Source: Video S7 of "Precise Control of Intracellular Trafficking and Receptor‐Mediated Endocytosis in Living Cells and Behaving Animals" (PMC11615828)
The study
The authors build a tool meant to tether chosen vesicles to the cytoskeleton on demand. One dimerizing domain (FKBP) is put on a vesicle marker and its partner (FRB) on a microtubule-binding protein (EMTB); rapamycin makes the two domains bind each other.

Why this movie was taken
It is a long-term test. COS7 cells co-expressing EMTB-CFP-FRB (microtubules; not shown as a separate channel here) and TGN38-mNeon-FKBP (green, marks post-Golgi vesicles) were given 0.1% DMSO (solvent control, top row) or 100 nM rapamycin ("Rapa", bottom row) for 5 min. The drug was washed out and cells were kept a further 24 h before filming. Left column: fluorescence. Right column: "Trajectory", computer tracks of the vesicles accumulating over time; track colour probably codes mean speed, but no colour key is shown. Live wide-field imaging, one frame every 2.5 s for 90 s; the printed clock counts filming time. Scale bars 10 µm; the two rows are at different magnifications.

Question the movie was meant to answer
How do the labelled vesicles move 24 h after a brief rapamycin treatment, compared with the DMSO control?

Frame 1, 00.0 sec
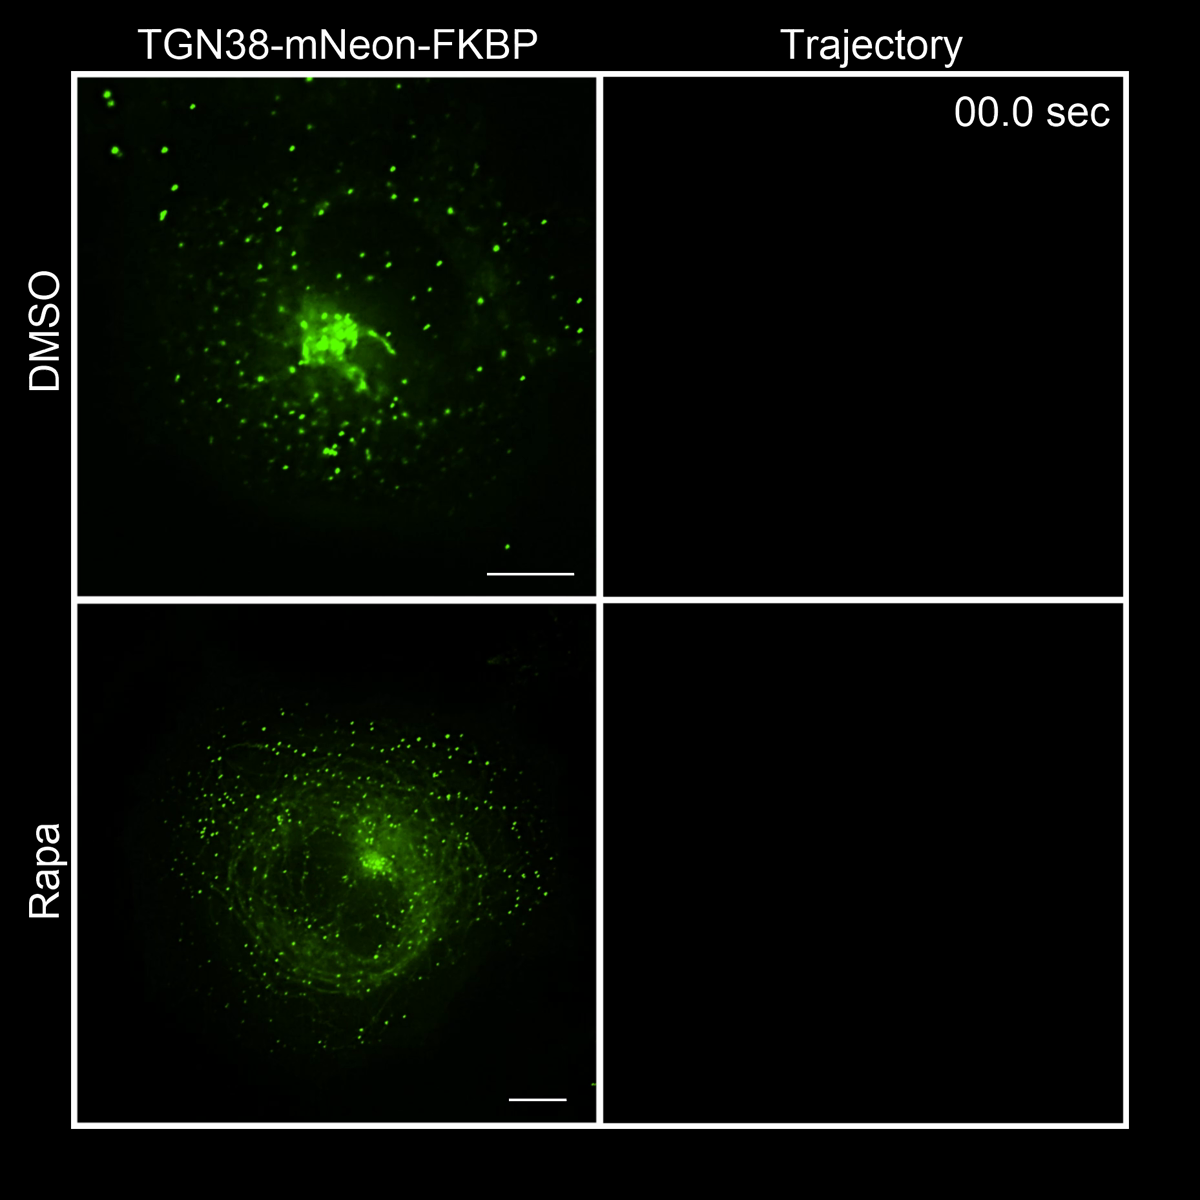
TGN38 is a membrane protein that cycles from the trans-Golgi network to the plasma membrane and back through endosomes, so TGN38-mNeon-FKBP marks both the Golgi and the carriers moving to and from it. In animal cells, kinesins and dynein haul such carriers along microtubules in runs broken by pauses. Here EMTB-FRB coats those same tracks, and rapamycin should bridge FKBP to FRB, adding a static link that motors must pull against. The movie tests whether a 5 min dose still restrains carriers a day after washout.

The DMSO cell shows the ordinary arrangement: a compact trans-Golgi beside the dark nucleus, with short tubular extensions and separate carriers scattered through the cytoplasm. In the rapamycin cell the juxtanuclear pool looks smaller, many carriers are spread outward, and faint curved filaments of marker wrap the cell centre. Their shape suggests microtubules, so some TGN38 is probably still bound to EMTB on the lattice. CFP bleed-through is a weaker explanation, because the DMSO cell carries the same EMTB-CFP-FRB and shows no such filaments; in the authors' acute test, similar marker-bearing filaments stand out only after rapamycin is added. Differences in expression could still alter the filaments and the Golgi pool in these single cells. No tracks have accumulated yet, so this frame shows where the carriers are but not whether they are held.

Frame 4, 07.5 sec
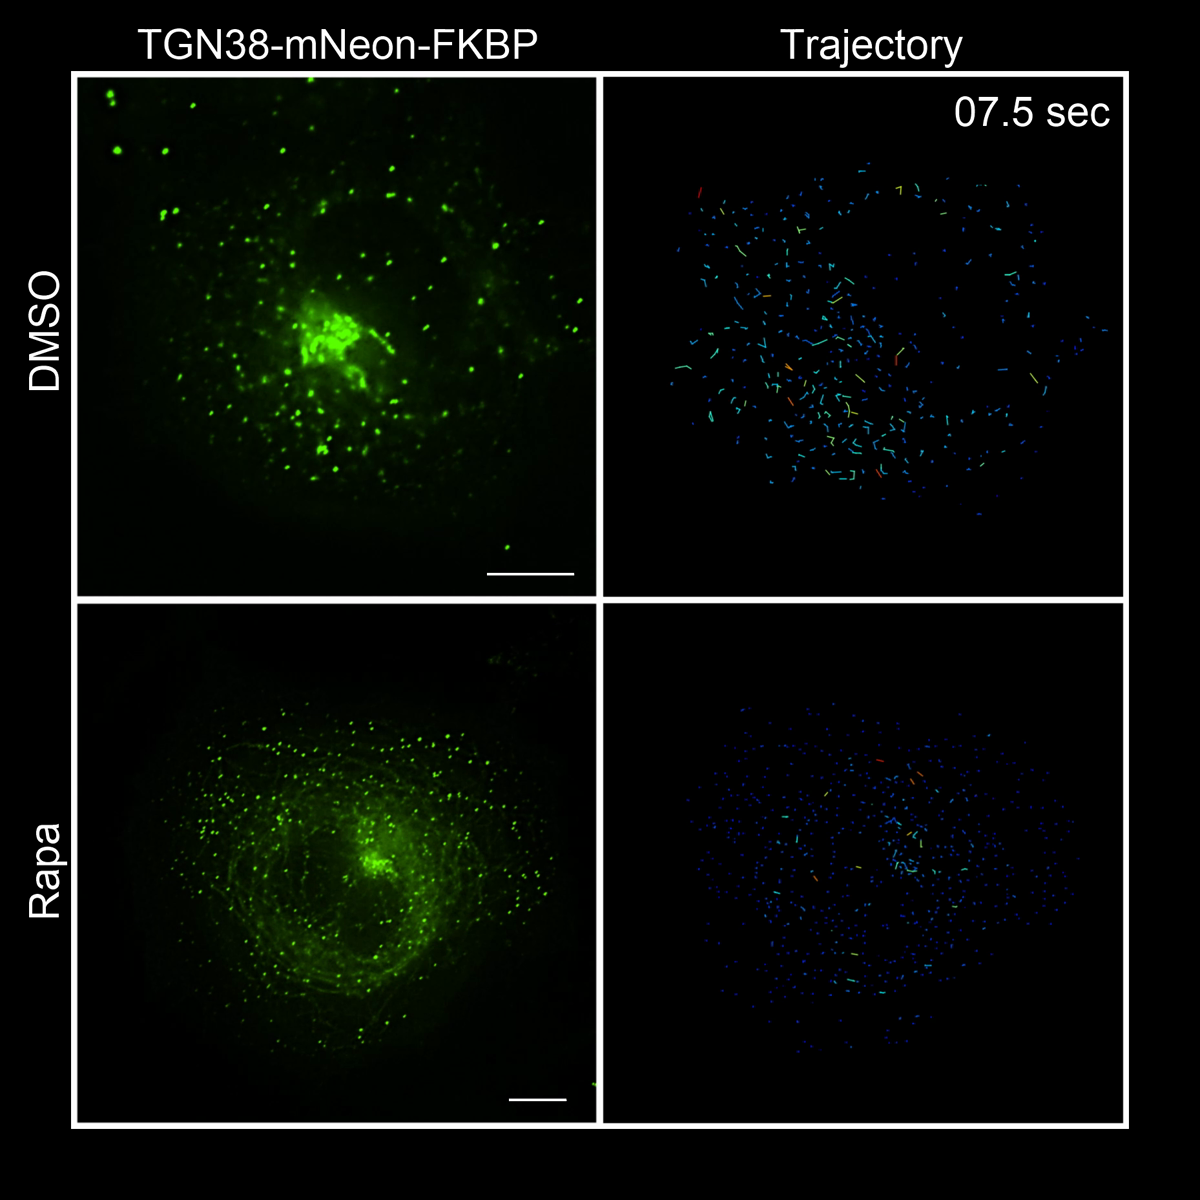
The rapamycin cell's carriers are nearly stationary while the control's are being transported, so a 5 min dose still appears to restrain them a day later. In the DMSO cell, many carriers around the Golgi and out toward the nearby cell edge have drawn straight or bent tracks, mostly under 1 µm long, with a minority reaching 1-2 µm. The fastest cover 1 µm or more in one 2.5 s interval, which suits motor-driven runs, while others barely move, as expected of pausing carriers.

In the rapamycin cell most peripheral carriers leave only points, a difference larger than its lower magnification would produce. The spots keep their positions, and the curved filaments persist around them, which fits carriers cross-linked to the microtubule lattice that motors cannot pull free. Longer tracks are few and gather mainly near the Golgi, with some isolated fast ones farther out; these may be carriers with newly made, unbridged TGN38, although mislinked spots could look similar. Lost motor activity or altered microtubules could also stall carriers, and this is one cell per condition.

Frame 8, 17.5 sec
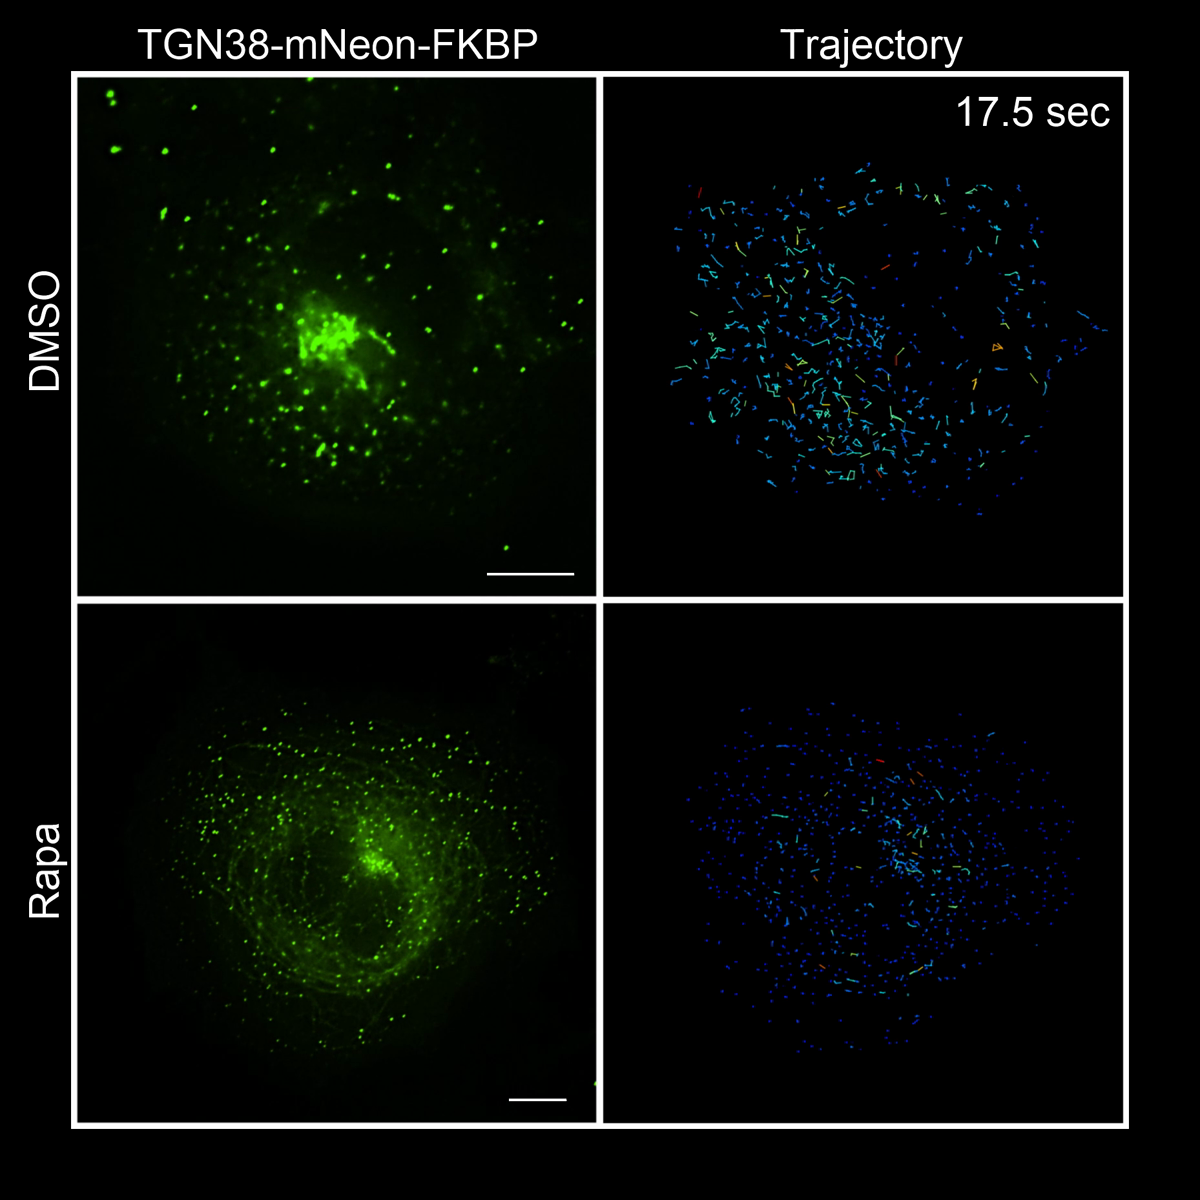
The longer window separates pausing from holding. Control carriers keep moving in a stop-and-go way, while most rapamycin-cell carriers have not left their spots in 17.5 s. In the DMSO cell, tracks have multiplied and many have become kinked or doubled back, most still spanning less than about 1.5 µm. Such turns suit short motor runs broken by pauses, reversals or microtubule switches, although sparse sampling and mislinked neighbours could draw some of the sharp loops. The Golgi itself stays put, so the cell is not drifting.

In the rapamycin cell, nearly nine in ten outer carriers (more than 16 µm from the Golgi) still have a spot within half a micrometre of their starting place, against about six in ten in the control. A carrier that had merely lost its motors would probably still jiggle through the cytoplasm, so this stillness favours a physical anchor, most simply the FKBP-FRB bridge to EMTB, though trapping by other structures is possible. The hold has exceptions: one carrier near the margin slid about 1 µm outward and then stopped, and a minority moves near the Golgi and among the central filaments.

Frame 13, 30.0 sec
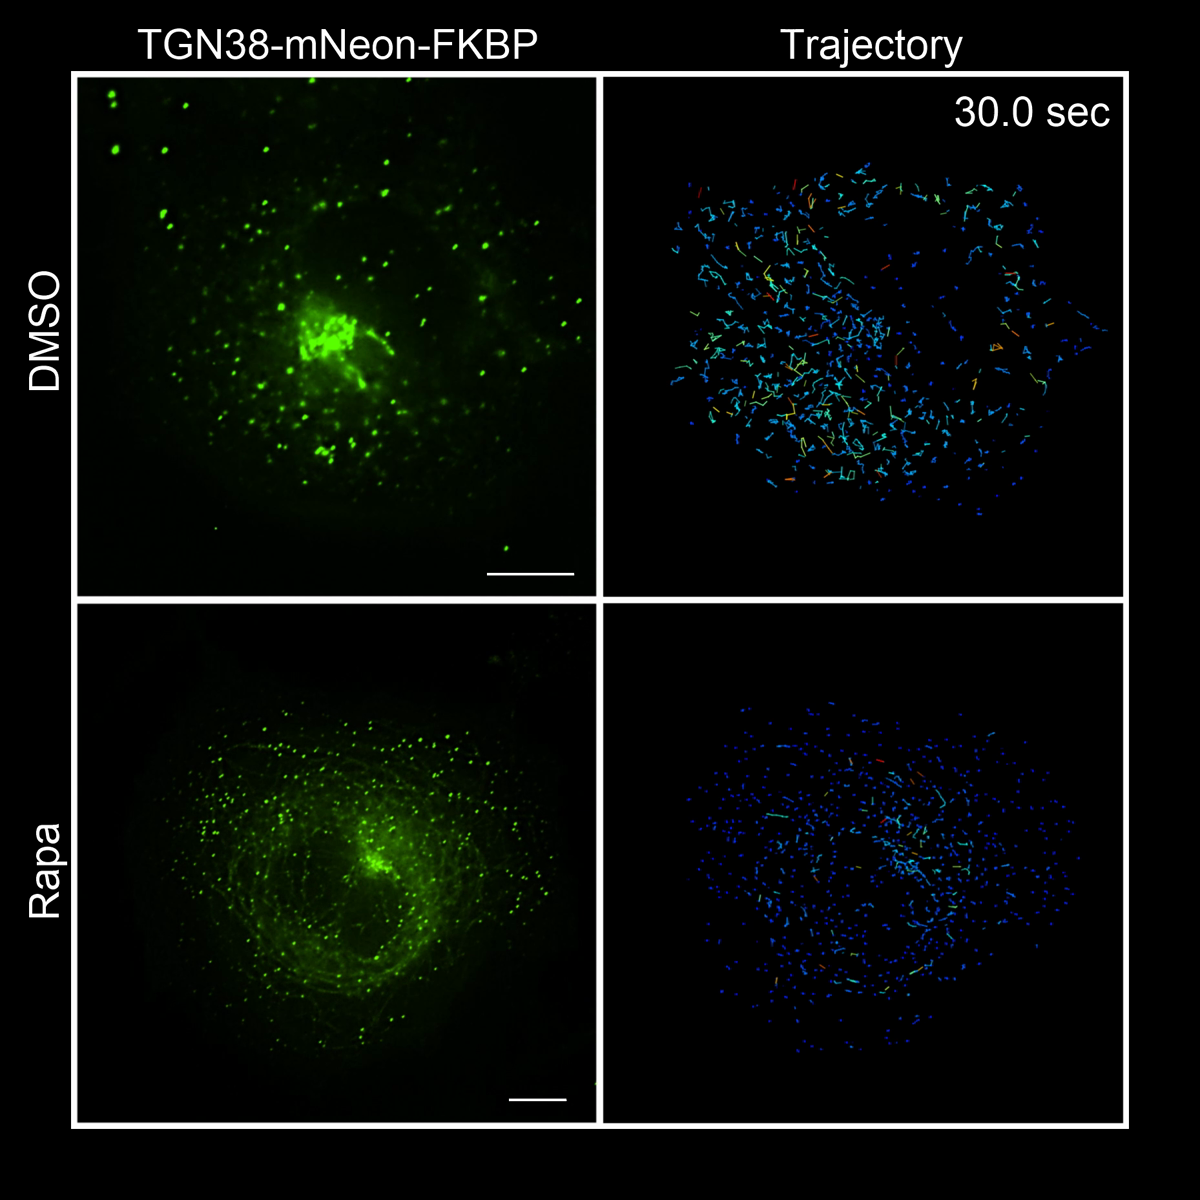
Control carriers keep turning over: over these 12.5 s the DMSO cell gains many short tracks, while many older ones, including several of the fastest, stop growing. Those carriers probably fused, left the focal plane or were lost by the tracker, and others took their place, as expected of ongoing traffic. Most tracks still span less than about 2 µm and very few exceed 3 µm, so movement remains a series of brief runs and not long hauls. Some control carriers, including several beside the nucleus, hardly move, so stillness alone does not prove tethering; what differs is how common it is.

In the rapamycin cell, about four in five outer carriers have now held their places for 30 s, within about half a micrometre, against about half in the control. New short tracks gather mainly around the Golgi and among the perinuclear filaments. This strengthens the earlier picture of incomplete restraint at the centre, perhaps because fresh TGN38 carriers form too few bridges there, although crowding makes linking less reliable.

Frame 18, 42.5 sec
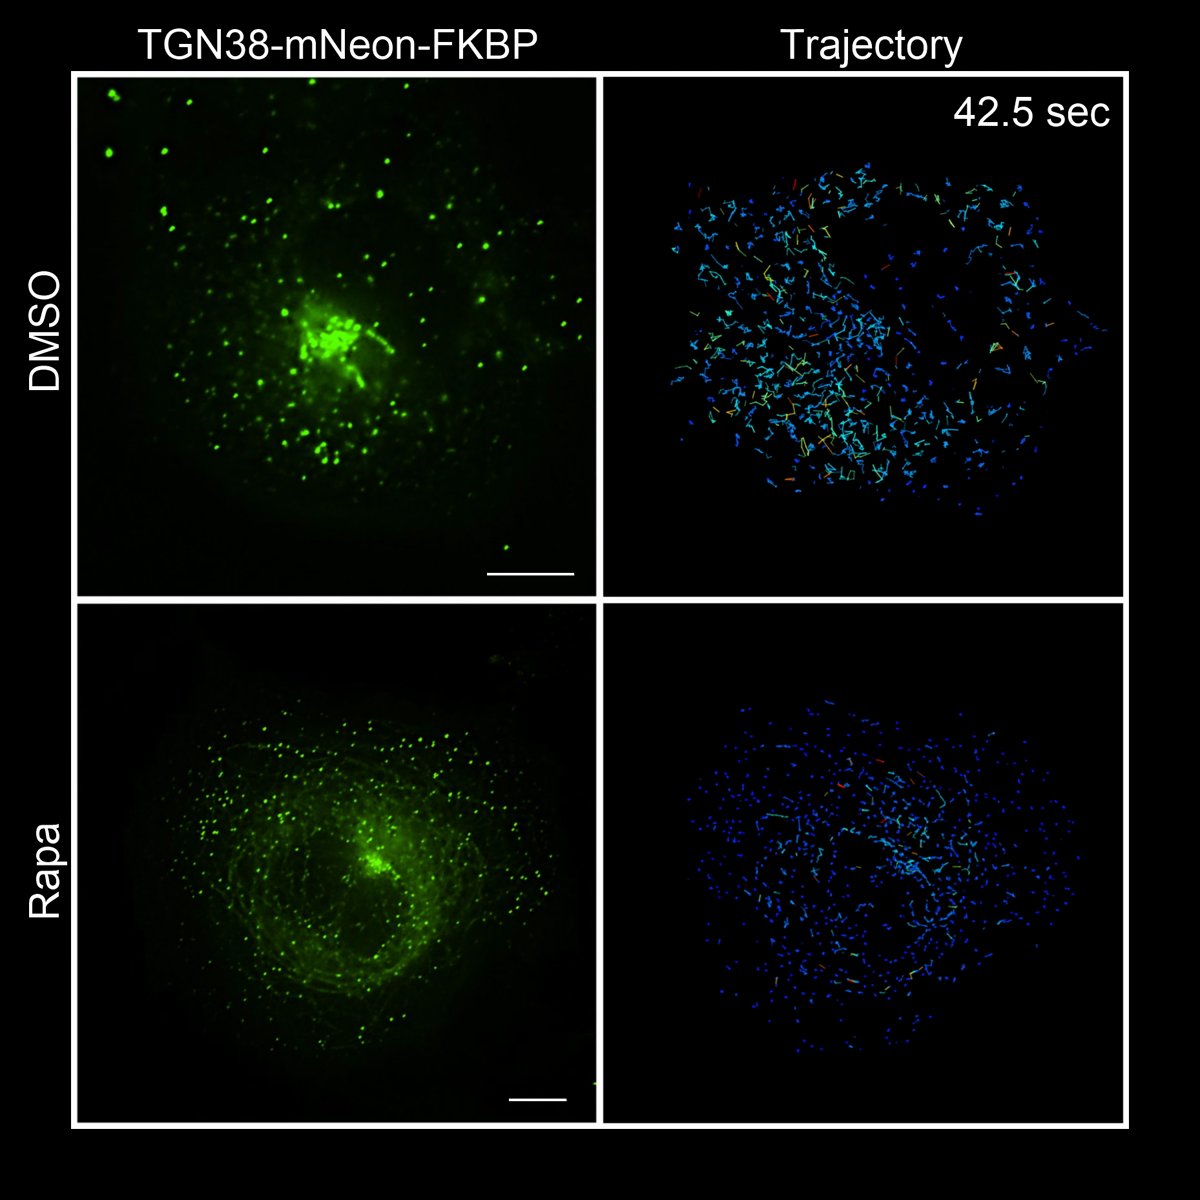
The control cell keeps redistributing its carriers locally, while the rapamycin cell's outer carriers stay parked. In the DMSO cell, the group between the Golgi and the nearby cell edge has visibly rearranged since 30 s, yet the added tracks are still mostly short and kinked, and few reach beyond 3 µm. Bound motors of opposite direction, which in other cells often share one cargo, could produce such movement with little net progress. The Golgi and its tubular extensions stay in place, so carriers move around a stable source.

In the rapamycin cell, about three quarters of the outer carriers are still at their starting places, against about a quarter in the control, and their tracks remain points. Most of the curved filaments also keep their courses. That matters because a tether holds a carrier still only if its microtubule neither slides nor disassembles; these may be long-lived microtubules, perhaps steadied by EMTB. New short tracks again collect around the Golgi and perinuclear filaments. An isolated fast one lies about 15 µm from the Golgi, so some carriers escape restraint beyond the crowded centre too, unless this one is mislinked.

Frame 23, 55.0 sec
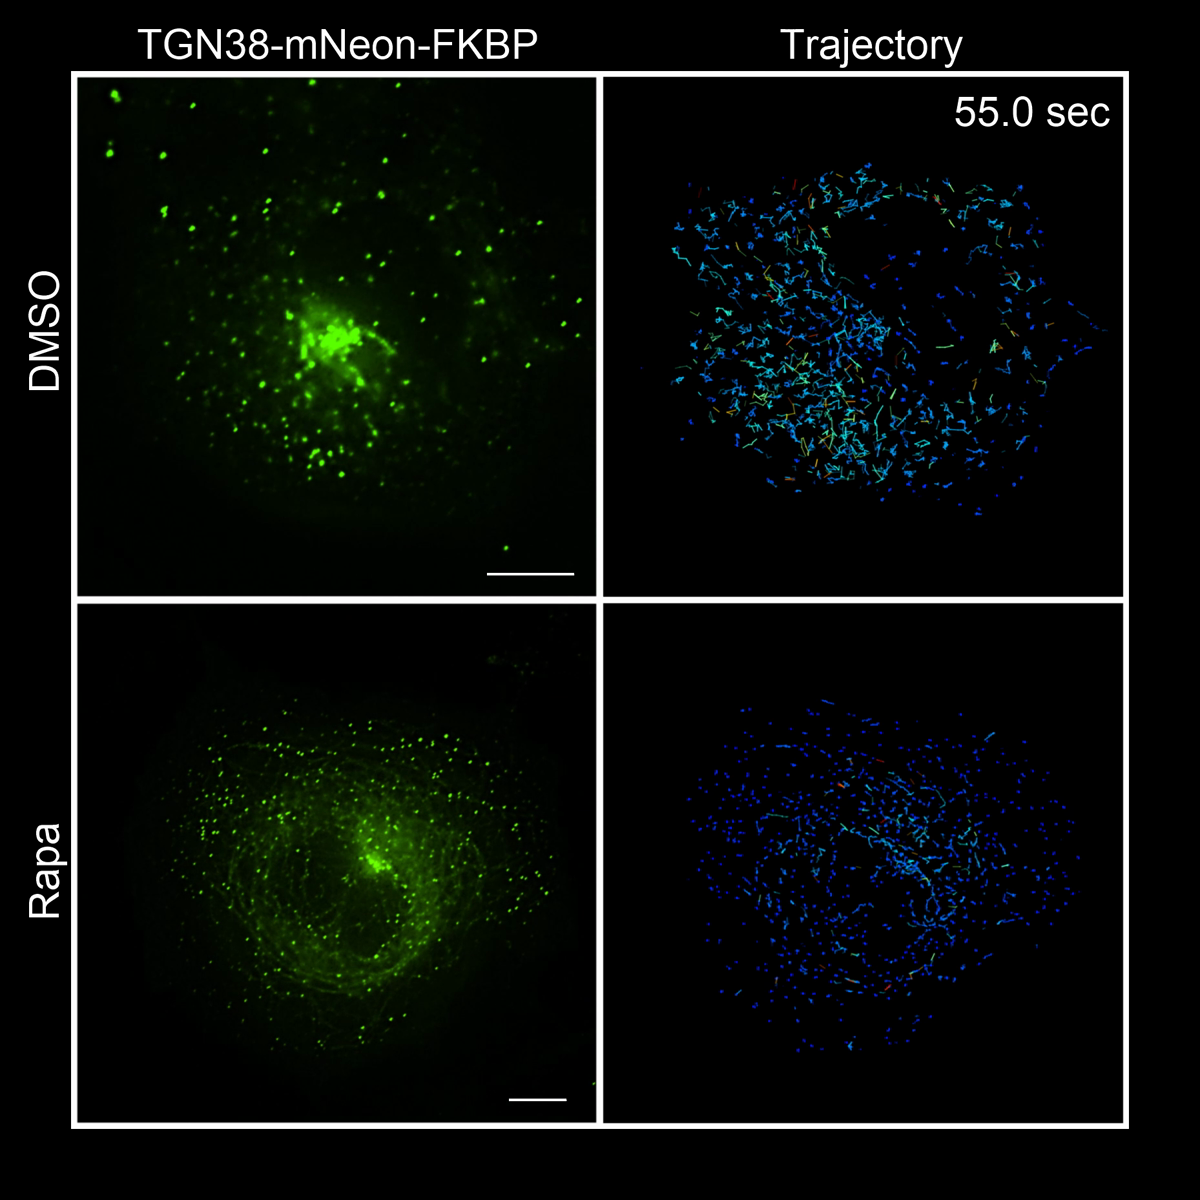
Restraint in the rapamycin cell holds through 55 s but is not absolute even far from the Golgi. About three quarters of the outer carriers still match their starting places, with point-like tracks. However, the marginal carrier that had slid outward and then sat still for more than 30 s has turned round and moved over 1 µm back inward since about 50 s. A reversal suits motors of opposite direction on one cargo, with too few FKBP-FRB bridges to resist them, though a shifting microtubule could carry it too. Another carrier, at the opposite edge, now has a small, compact track of local wandering. Closer in, new tracks beside the Golgi line up in an arc along the edge of the dark nuclear area, where marker-bearing filaments also run, which suggests that unrestrained carriers still use these microtubules. Mislinking could exaggerate this alignment.

The DMSO cell keeps trafficking: carriers between the Golgi and the nearby edge have rearranged again, and a fresh run of about 2 µm crosses a sparse area beyond the Golgi. The arched Golgi extension beside the nucleus is beaded but unbroken at about 4 µm, so it gives no sign yet of breaking into carriers.

